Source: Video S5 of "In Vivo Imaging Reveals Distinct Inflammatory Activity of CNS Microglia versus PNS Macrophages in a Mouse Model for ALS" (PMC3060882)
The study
The authors image microglia and axons in the spinal cord of living, anaesthetised SOD1-G93A mice, a model of the motor neuron disease ALS, at several disease ages. They cut single axons with a focused laser and film the surrounding cells. They also image macrophages and axons in peripheral nerves and roots.

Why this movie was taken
It is the advanced clinical stage example (120-day-old mutant) in a set of lateral column recordings that also covers control and younger mutant mice. Green is EGFP driven from the Cx3cr1 locus (microglia; also monocytes and macrophages). Red is EYFP in projection neurons and their axons, shown in false colour. One axon is transected by laser at 0 min; the lesion appears as autofluorescence in the image centre, marked by an arrow. Rostral is left. Each frame is a maximum intensity projection of a z-stack, about 115 s apart, from -25 to 120 min (printed clock). Scale bar 20 µm.

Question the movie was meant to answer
How do microglia and the cut axon behave before and after a single axon transection at this disease stage?

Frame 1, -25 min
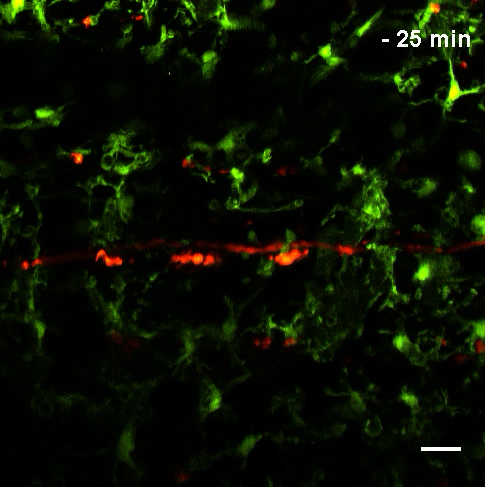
The lateral column is white matter: long axons run rostrocaudally through it while microglia survey the tissue between them. EYFP fills only a subset of axons, so the dark space also holds unlabelled fibres, myelin and glia. In healthy cord, microglia keep small bodies and fine branches that constantly extend and retract; when an axon is cut, ATP leaking from the damage draws those branches to the site within tens of minutes, largely through P2Y12 receptors. The laser cut will test whether that response survives in advanced disease.

Before any cut, this tissue is already degenerating. One axon still runs continuously across the field, but swollen, beaded EYFP fragments lie in line beside it, probably the remains of a neighbouring axon that has broken up, and smaller isolated pieces lie elsewhere, some touching EGFP cells. Many of those cells look reactive: rounded bodies with few or stubby branches, and clusters of ring-shaped profiles that suggest vacuoles or membrane wrapped around myelin or debris. A few, such as the cell with long tapering processes at the upper right, remain branched. Some rounded cells could be infiltrating monocytes or macrophages, since Cx3cr1 marks these too. Whether any are surveying cannot be judged from one time point.

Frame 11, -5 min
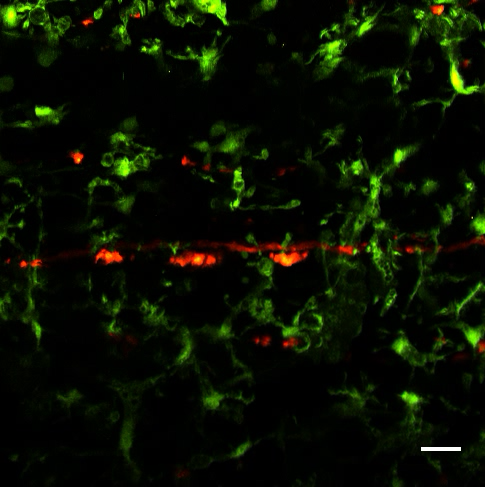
Several EGFP cells are still remodelling before the cut, so this late-stage population is not frozen. Beside the intact axon, a vacuolated cell mass condenses from a broad cluster into a narrower column between -25 and -11 min, while the chain of ring-like profiles just across the axon keeps changing shape. A rounded, bright cell nearby persists until about -11 min and is then lost from view; it may have moved or changed shape, though a small shift in depth could also hide it. By -5 min slender processes are visible in that area.

This looks more like coarse rearrangement of reactive cells than the fine, evenly spaced probing of healthy microglia. Elsewhere, rings in the upper-left cluster hold their place, which fits membrane around long-lived contents such as myelin debris, but does not prove it. The axon stays continuous and its neighbouring EYFP fragments barely move, with no visible clearance in 20 minutes. The EGFP cells do not converge on one point, giving a restless baseline against which to judge the cut.

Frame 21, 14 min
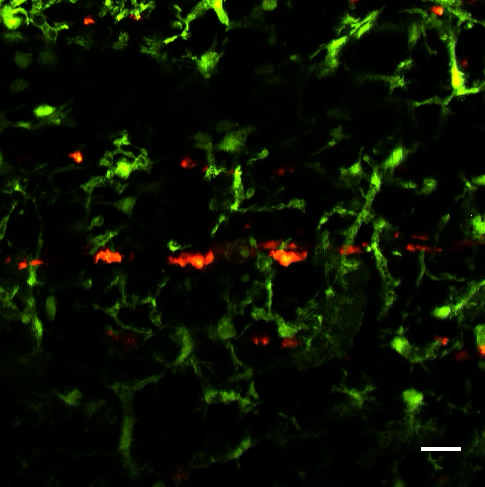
The injury draws only a brief, incomplete reaction from the EGFP cells, while the cut axon loses its EYFP on both sides. Small autofluorescent specks in a faint halo mark the cut. Between 0 and 4 min the branched cell beside the axon sends thin processes toward it, one touching the axon just rostral to the lesion, and cells across the axon raise several fine tips that stop about 13-15 µm short. Most have pulled back by 6-8 min, and no ring forms. In the control recording of the same column, processes from several cells already arc around the cut by about 8 min. Here damage is apparently detected, but the response is not sustained, so weak signalling or poor steering is a plausible explanation.

The stretches of axon between the old fragments fall to about half or less by 4 min and to roughly an eighth by 14 min near the cut, though about half remains at the far caudal edge. The neighbouring fragments stay bright, which argues against general bleaching. Cytosolic EYFP probably leaks from the torn ends as calcium enters and begins to dismantle the axon, although true fragmentation cannot yet be separated from dye loss.

Farther along, the vacuolated column narrows and a curved branch beside it lengthens, continuing the motion seen before injury. The upper-left rings deform but persist.

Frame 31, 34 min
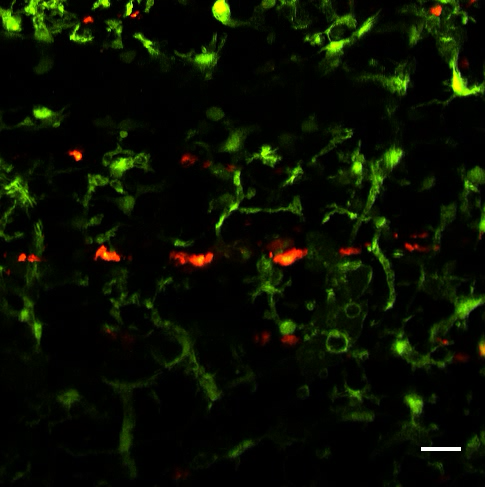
The EGFP cells are still making large membrane rearrangements away from the cut, and 34 minutes after injury they have not enclosed it. Below the axon, a curved fold beside a broad, faint EGFP sheet becomes a cup by 18 min and a closed ring 13-15 µm across by 24-32 min, next to a rounded cell body. At 34 min that ring is missing, and a smaller one, about 10 µm across, stands some 15 µm caudal to it, with a second small ring nearby. The switch happens within one frame interval and with a general change in brightness, so this may be a different ring at another depth rather than the first one tightening. Engulfment of an unlabelled myelinated fibre or debris would suit the size. Macropinosomes are usually 0.2-5 µm (PMC11241348), so a macropinosome this large would be unusual. The rings hold no visible EYFP, so their contents are unknown.

Caudal to the cut, a process tip forms a small ring touching an EYFP fragment at about 24-30 min. By 34 min the ring is gone but the fragment remains: contact without visible clearance. The vacuolated process crossing there becomes smoother and thinner.

The cut axon's remnants dim further, and the stretches between fragments are now almost empty of EYFP. Motility clearly persists, strengthening the case for impaired damage sensing or steering. Several cells change together after 30 min, including one that appears rounded, so a depth shift may contribute.

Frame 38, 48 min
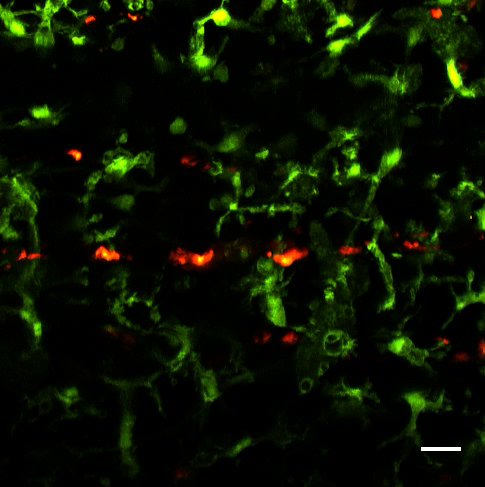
An EGFP cell body begins to migrate toward the injury, although 48 minutes after the cut no processes have gathered around it. A small rounded body, joined by a thin stalk to a cluster of membrane beside the caudal fragment, has sat about 45 µm from the cut, next to a separate EYFP fragment. It swells and lengthens around 44 min, then slides roughly 8 µm along its stalk, away from that fragment and toward the cut axon. Cytoplasm and soma are probably being pulled along a process already in place. This could be delayed attraction to damage, but bodies also move tens of micrometres without any cut in another recording of a mutant of this age, so the direction may be chance.

Near the dark gap, a rounded cell without processes appears to travel about 15 µm rostrally in the last few minutes rather than toward the cut. That speed and shape would suit an infiltrating monocyte or macrophage, though an amoeboid microglial cell is possible.

In the broad EGFP sheet, the larger ring persists at one place and gains an inner ring, the smaller one fades, and another appears at the sheet's edge by 42 min. A ring that stays put while others come and go suggests both stable and labile membrane folds. Caudally, two thick cells extend branches without converging on the cut.

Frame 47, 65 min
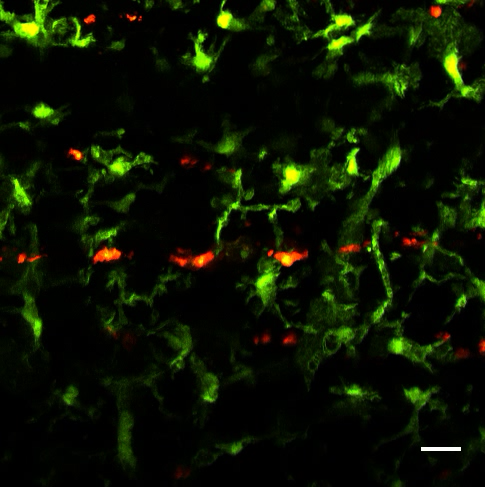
EGFP cells now reach the injured area on both sides, but the response is late, sparse and slow compared with the usual P2Y12-driven convergence. Across the axon, the migrating cell draws its body about 14 µm farther by 57 min, leaving a thin trailing process, and settles about 20 µm from the cut beside the caudal fragment. Since 42 min it has covered roughly 25 µm in a nearly straight line toward the lesion. The branched cell beside the cut lengthens one process by roughly 9 µm, to the rostral fragment. By 61-65 min a second branch from its horizontal arm approaches the caudal fragment. No ring forms around the cut, and the fragments are not visibly reduced.

Weak, delayed attraction to damage could explain this combination. Chance remains possible, because the soma followed its own existing stalk and similar remodelling occurs far away: a vacuolated process extends toward the broad sheet, and a new membrane ring forms in the rostral cluster. The sheet's large ring shrinks slowly to about 7 µm without leaving its place, as a closing phagosome or wrapped fibre might.

The rounded cell continues rostrally, then fades from view by 65 min, probably leaving the imaged depth.

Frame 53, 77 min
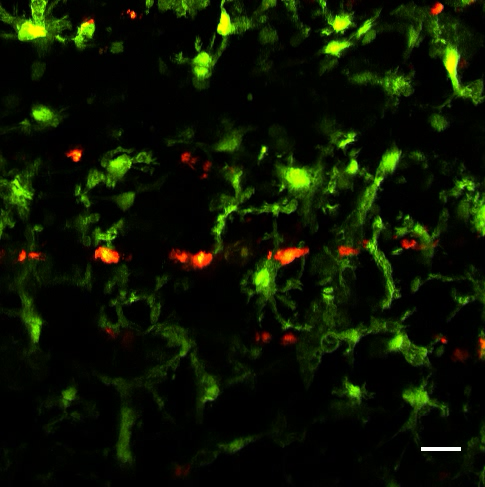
The late arrivals at the cut hold their places while other EGFP cells redirect large processes within minutes elsewhere. The branched cell's arm on the rostral fragment keeps thickening, and the soma beside the caudal fragment stays 17-20 µm from the lesion, so this is more than a passing touch, though still without a closing ring. Weak, delayed recruitment therefore remains possible alongside undirected motility.

The vacuolated process caudal to the cut lets go of the broad sheet, while its axonal end sends out, or joins, an arch about 25 µm long that reaches a more caudal EYFP fragment by 67-69 min. A long branch beyond that fragment withdraws at the same time, so one cell may be shifting cytoplasm between arms. By 77 min the arch is thinner and detached, and the fragment remains.

In the rostral cluster, the new ring is lost and EGFP membrane comes to overlap an EYFP fragment, possibly the start of engulfment, though projection could superimpose them. A second rounded cell travels about 20 µm rostrally after 69 min, passing well lateral to the axon, again probably a monocyte or amoeboid microglia.

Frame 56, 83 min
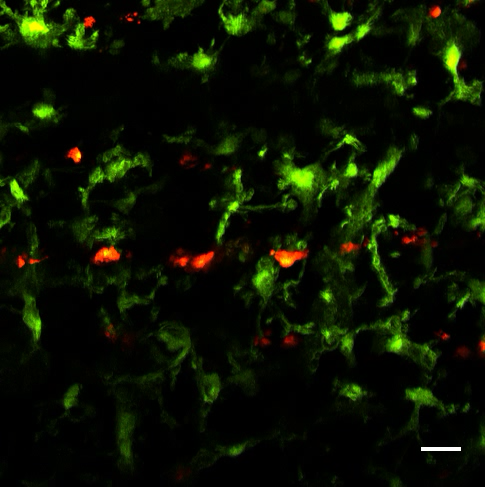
EGFP contact with the cut axon's surroundings reaches its peak and then begins to loosen, still without a ring. The branched cell's arm on the rostral fragment is thickest at 81 min and starts to pull back at 83 min, while its horizontal arm thins to a thread. On the other side, a ruffled tuft of membrane spreads over the edge of the caudal fragment opposite the settled soma by 81-83 min, so EGFP membrane now borders that fragment on two sides. This could be the start of engulfment, though projection may superimpose them.

Farther caudally, an elongated cell's process spreads from a narrow column into a broad, ruffled veil over another EYFP fragment by 81 min. Its soma then stretches into that process, probably as actin-driven protrusion and cytoplasmic flow shift the cell toward the debris. The fragment persists, so contact has not become clearance. The nearby arch reconnects with the vacuolated process at 79-81 min, so its detachment was probably brief or only apparent.

Lateral to the axon, a rounded cell elongates while travelling about 8 µm rostrally, again passing by the injury, like a monocyte or amoeboid microglia.

The cell across the axon appears less branched and the broad sheet dims, but these changes coincide at 83 min, so a depth shift may explain them.

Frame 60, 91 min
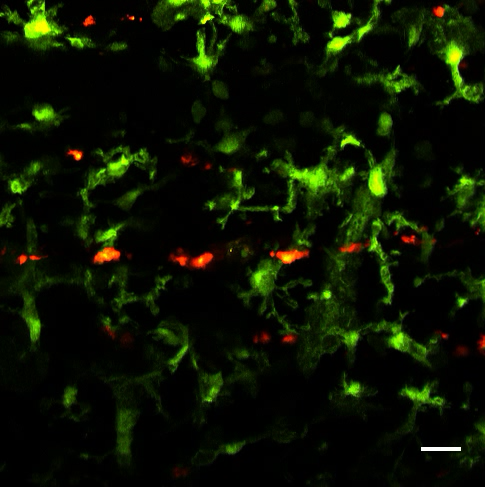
The branched cell beside the cut now draws away from the injury, ending a contact with the rostral fragment that had lasted more than 20 minutes and had not become a barrier. That arm shortens by roughly 7 µm between 83 and 87 min, leaving a thin tip, while its horizontal arm rethickens and meets a process from the larger neighbouring cell. The soma beside the caudal fragment stays about 16 µm from the cut, and the membrane tuft over that fragment remains, so the withdrawal is one-sided. No ring has formed around the lesion.

Caudally, the elongated cell's soma condenses and slides about 7 µm into its veil, supporting the idea that its cytoplasm is being pulled toward old debris; the EYFP fragment beneath survives.

The broad sheet and the branches of the cell across the axon recover by 85 min, so their dimming at 83 min was a depth effect. A second, smaller dip follows at 87 min, but the shortened arm stays short afterwards, so its retraction is real.

The lateral rounded cell travels about 19 µm rostrally, slowing after 87 min. Dim, round, process-free EGFP cells, which have crossed the dark gap since before the cut, become numerous again from 85 min, most changing position between frames. They are probably monocytes, perhaps in or beside a vessel, and they do not gather at the cut.

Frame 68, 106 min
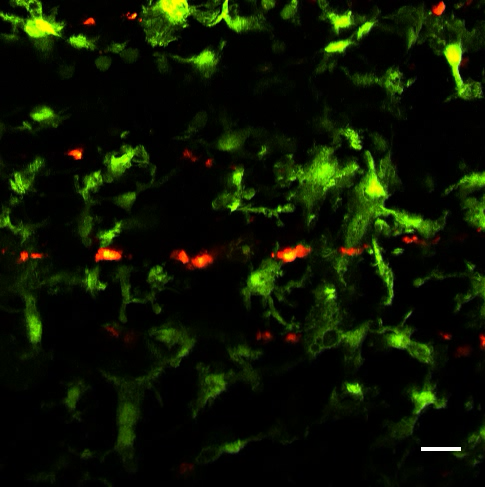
The late-stage EGFP cells are redistributing cytoplasm toward old axon debris, still without building a barrier at the cut. Caudal to the lesion, the arch's far arm withdraws past its EYFP fragment by 96 min, and the rest thickens into an irregular mass beside that fragment. By 106 min the veil cell's body is drawn to a point that runs straight into this mass. The arch may therefore belong to the veil cell rather than to the vacuolated process, as I assumed, although projection could superimpose them. Both fragments remain.

At the cut, the soma stays about 16-18 µm away. The caudal fragment beside it now covers roughly a fifth less area than before 85 min, while the rostral fragment is little changed. Slow trimming is possible, but part of the change came with the depth shift at 87 min.

The branched cell's link to its larger neighbour is lost soon after 91 min, and the neighbour's body then spreads into a ruffled skirt. In the broad sheet two rings stand out. The larger lies where a ring has been visible in most frames since 36 min, which fits a long-lived phagosome or wrapped fibre better than repeated brief gulps of fluid.

The dim round cells have left their earlier positions, and others lie farther rostrally in the dark gap. This fits continued monocyte traffic, though individuals cannot be traced.

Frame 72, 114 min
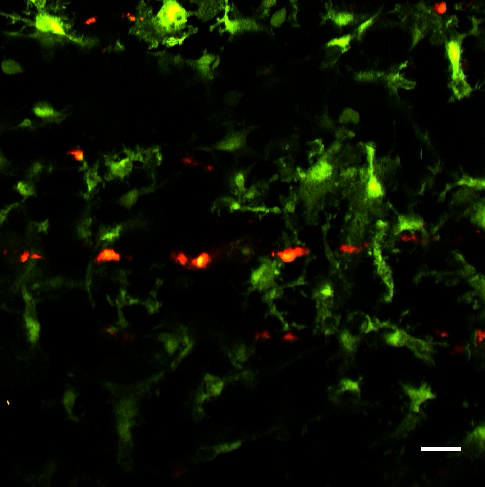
One EGFP cell keeps its place beside the cut while others touch old debris and let go, and nearly two hours after injury no cell has enclosed the lesion. The soma by the caudal fragment stays about 16-17 µm from the cut. Rostral to the lesion, a branch leans up to the nearest EYFP fragment around 110-112 min. It is missing at 114 min, but whether it drew back cannot be told, because the whole field dims sharply in that interval.

Caudally, the link between the veil cell and the irregular mass is lost at 108 min, returns at 110 min, breaks again, and is a bare thread at 114 min, so those two may only touch intermittently. A rounded cell separates from that mass and slides about 10 µm caudally along the axon by 112 min before disappearing. Part of what I read as thickening arch was therefore probably this separate mobile cell.

The broad sheet keeps its long-standing ring while folds multiply around it at 112 min, so labile ruffles surround a more stable structure. The sheet thins at 114 min as many other cells dim or gain fine branches, so a depth shift is likely. The fragments persist.

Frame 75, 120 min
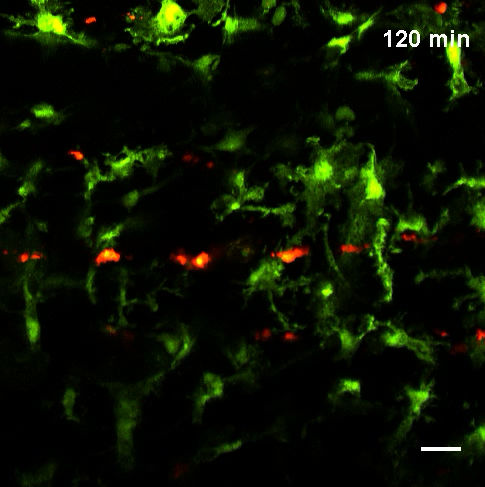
The late-stage EGFP cells are still remodelling two hours after the cut, yet none has enclosed it, so the failure looks like one of sustained sensing or steering rather than of motility. The lesion specks stay uncovered, and the nearest soma keeps its position about 15 µm away, beside the caudal fragment.

Away from the injury, the veil cell's trailing process thins after 116 min while its soma broadens, consistent with cytoplasm draining forward as the rear retracts. Its veil still lies over an EYFP fragment. The curved fold by the broad sheet opens by 116 min, and by 120 min a branch bridges to the neighbouring cell, so this fold is labile. Far lateral to the axon, one process tip reshapes into an open cup without visible EYFP.

A dim round cell in the dark gap disappears after 114 min, through migration or a depth shift. The main EYFP fragments survive, so this movie shows contact but no convincing clearance. Reduced P2Y12 signalling is one possible cause, untested here: microglia lacking P2Y12 keep normal baseline motility but cannot direct branches to damage, and in symptomatic SOD1-G93A cord P2Y12 labelling was not found on rounded, phagocytic microglia (PMC4142314).

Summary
In the lateral column, microglia normally survey white matter and send processes to an axon leaking ATP. Here, degeneration is already under way at -25 min: swollen EYFP remnants lie beside one continuous axon, among many rounded, stubby or vacuolated EGFP cells. These cells are nonetheless mobile, condensing and reshaping before the cut. After the cut at 0 min, a few processes reach toward it for about 4 min and most then pull back. The axon loses EYFP on both sides, to roughly an eighth near the cut by 14 min, probably through leakage and early breakdown. The older fragments stay bright. One soma then migrates roughly 25 µm toward the lesion (42-57 min) and settles 15-20 µm away, beside the caudal fragment. A neighbouring cell's arm touches the rostral fragment from about 59 min, thickens until 81 min and withdraws by 87-89 min. Farther caudally, a cell spreads a veil over an old fragment (81 min) and its soma moves in after it. At 120 min the lesion remains unenclosed and the main fragments persist. Some simultaneous changes, at 32-34, 83-87 and 114 min, were wholly or partly depth shifts.

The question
The movie gives a partial answer. The EGFP cells are active before and after the cut but mount no rapid, sustained, convergent response. EGFP within 15 µm of the cut rises by about a third in the first 4 min and falls back, whereas in the paper's control lateral-column recording it rises several-fold as processes ring the lesion within about 8 min. The late soma migration and flanking contacts leave weak, delayed attraction possible. The soma's path was nearly straight toward the cut, but it followed an existing stalk, and cell bodies move tens of micrometres without injury in another 120-day mutant. The axon changes from continuous at -25 min to dim remnants at 14 min and is essentially lost by 34 min; leakage cannot be separated from fragmentation. The pattern suggests impaired sensing or steering rather than lost motility, but one lesion cannot establish a stage effect.

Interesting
1. Rings 7-15 µm across form in or beside a broad EGFP sheet. Some come and go, but one is visible at the same place in most frames from 36 to 112 min. Usual macropinosomes are 0.2-5 µm (PMC11241348), so engulfed or wrapped myelin is more likely than fluid uptake. I am fairly sure of the persistence, but unsure of the contents. Fluid-phase dextran plus a myelin dye would separate the two.

2. Rounded, process-free cells travel rostrally by 8-20 µm within minutes (48-91 min), passing the lesion, and dimmer ones cross the dark gap from before the cut. They could be monocytes, some perhaps inside a vessel, or amoeboid microglia. I am fairly sure of the movement, but not of their identity. A Ccr2 reporter, microglial fate mapping and a vessel dye would test this.

3. Old EYFP fragments survive repeated contact and a covering veil. The one beside the settled soma covers about a fifth less area after 87 min, which could be slow trimming or a depth change. Phagocytosis may be stalled, or clearance may simply take longer than two hours. I am confident of the persistence, but projection makes true contact uncertain. Imaging the same fragments over days in three dimensions, with lysosomal and phagocytic markers, would test this.

